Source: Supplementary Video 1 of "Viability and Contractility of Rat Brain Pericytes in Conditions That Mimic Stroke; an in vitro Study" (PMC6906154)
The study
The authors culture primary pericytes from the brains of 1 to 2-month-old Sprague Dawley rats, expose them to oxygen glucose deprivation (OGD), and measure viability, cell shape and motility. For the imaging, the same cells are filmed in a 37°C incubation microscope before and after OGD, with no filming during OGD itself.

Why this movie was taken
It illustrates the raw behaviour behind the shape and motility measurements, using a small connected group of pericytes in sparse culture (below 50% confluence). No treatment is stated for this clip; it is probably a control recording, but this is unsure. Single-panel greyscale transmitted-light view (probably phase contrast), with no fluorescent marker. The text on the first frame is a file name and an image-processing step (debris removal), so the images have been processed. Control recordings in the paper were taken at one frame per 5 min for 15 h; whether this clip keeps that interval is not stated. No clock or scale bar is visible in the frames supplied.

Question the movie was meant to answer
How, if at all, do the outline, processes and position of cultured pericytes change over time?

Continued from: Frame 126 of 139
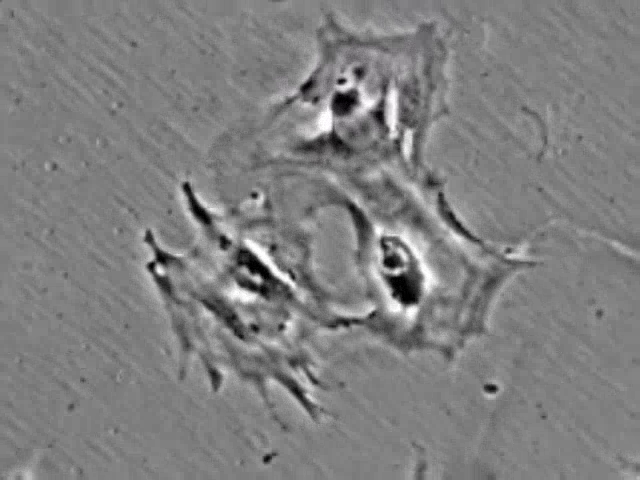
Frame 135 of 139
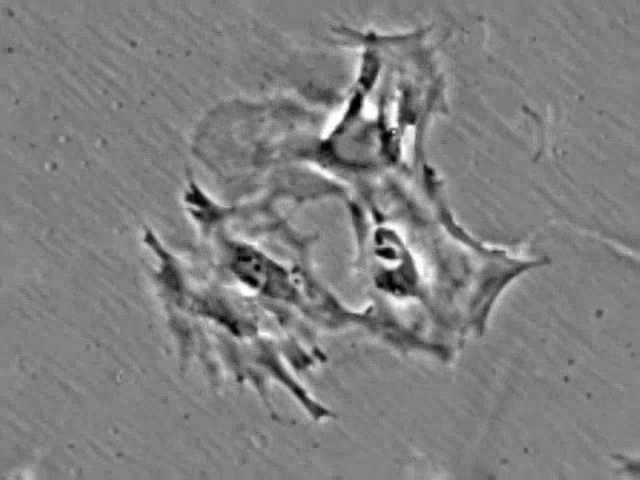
The upper pericyte now contracts hard on one side while spreading on the adjacent one. Its top flank recoils inward from about frame 129, and the dark spots beside the nucleus are drawn into a thick cord still anchored at the top rim, so those spots were mostly condensed cytoplasm, not debris. The fan-shaped lamella beneath creeps outward and gains a clearer rounded edge, probably through continued actin assembly. The nucleus shifts by about a third of its width toward the third cell, away from the fan, so contraction moves the body a little while the sheet spreads the other way.

The central clearing changes shape more than size. At its upper end the thin sheet starts to draw back toward the lower cell by about frame 128, leaving an angular notch that enlarges the opening modestly from about frame 131. At its base the lower cell spreads the other way and fills most of the slot above the bottom rim. The bright slit at the upper cell's seam appears only at the end and could be a gap or a thickened margin.

The lower pericyte shortens its upper arm into a spiky, dark stub, while its body loses its halo, probably by flattening, and shows nucleoli. The third cell's lower border straightens and its outer flank bows further inward, both consistent with tension between adhesions.

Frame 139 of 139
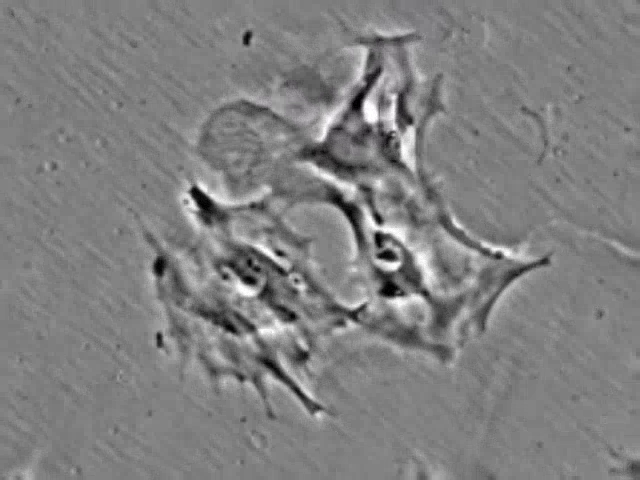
The upper pericyte shifts towards contraction even in the fan that had been spreading. The fan stops advancing by about frame 137, then draws in slightly and rounds up, with a sharper, darker rim and curved lines inside it. These may be contractile actin arcs or folds in a slackening sheet. The top flanks also recoil, leaving a narrow column on a shortened anchored rim and a separate side spike, probably still adherent. The bright slit at this cell's seam persists, so it is no passing flicker, but a gap and a thick margin remain indistinguishable.

The lower pericyte gathers its spiky upper arm into one compact stub by frame 137, while its other outer arm thins. The central clearing stops widening; its upper end becomes a smooth, dark-rimmed arch, as expected of an edge under tension.

All three nuclei stay nearly in place in this interval. Over the whole recording, however, the upper nucleus has moved about two nuclear widths and the others roughly one, bringing the upper and third cells' nuclei much closer together. The group therefore remodels edges and contacts and slowly draws inward, without migrating away; the sudden late dark spots are probably debris.

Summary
Cultured pericytes set their outlines through local competition between spreading, adhesion and contraction. Thin lamellae, probably actin-driven, extend over the substrate, while other edges bow or recoil between anchored points, probably under myosin II pull. Three connected cells do this throughout. In the upper cell, contraction dominates by frame 14 and one flank is abandoned by frame 47. A new sheet re-covers it by frame 53, and further retraction and refilling follow from frames 59 to 108. By frame 139 it has a rounded fan beside a narrow, anchored column.

Contacts also turn over: a seam tears at frames 31-36 and a later tether breaks by frame 93, yet other strands and sheets keep the group joined. A newcomer arrives by frame 21, links briefly to the third cell by frame 36 through a dark fragment already lying between them, then lets go by frame 39 and leaves. The central clearing shrinks to about half its size between frames 85 and 119; later its upper end reopens modestly (frames 128-135) while its base fills in. At 5 min per frame, which is unconfirmed here, the movie would span about 11.5 h.

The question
The movie answers the question clearly for outline and processes, and reasonably for relative position. Outlines change repeatedly and reversibly (frames 41-59, 92-108, 126-139), and processes extend, thin, break and re-form (frames 36-41, 81-98). Position changes slowly but not randomly: from frame 2 to the end the upper nucleus moves about two nuclear widths, with a clear step at frames 41-47 that is never reversed, and the other two move roughly one. The upper and third nuclei approach each other, their separation falling by about 40% by frame 92, so the group draws inward without migrating away. The newcomer moves in and out of view. Without a scale, confirmed interval or stated treatment, absolute speeds and OGD effects cannot be judged. Focus and processing limit edge measurements.

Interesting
The upper pericyte refills flanks it has just vacated (frames 47-53, 59-69, 92-108). Remaining adhesions or retraction fibres could guide renewed protrusion. I am confident of the re-spreading but not of its cause; paxillin and actin reporters with local Rac or ROCK inhibition could test it.

Contact survives individual tether failures because parallel strands and sheets remain (frames 36-41, 93-98), suggesting shared mechanical load. Rupture and persistence are fairly clear; load transfer is inferred. Laser-cutting one strand while measuring traction forces would test it, with N-cadherin imaging to show whether these are true junctions.

Beyond the third cell's arm, a process advances along the same fine fibre twice, at about frames 5-12 and 99-103, and withdraws each time without firm contact. The fibre was there before the newcomer entered and lies on another side from its exit, so this is probably a different cell using a standing fibre as a track. Contact inhibition, in which neural crest cells build tension across a contact before parting (PMC5988567), could explain the withdrawal. Confidence is low, because the cell body is out of view. Wider-field tracking of labelled cells, with the fibre cut or left intact, would distinguish guidance from chance.

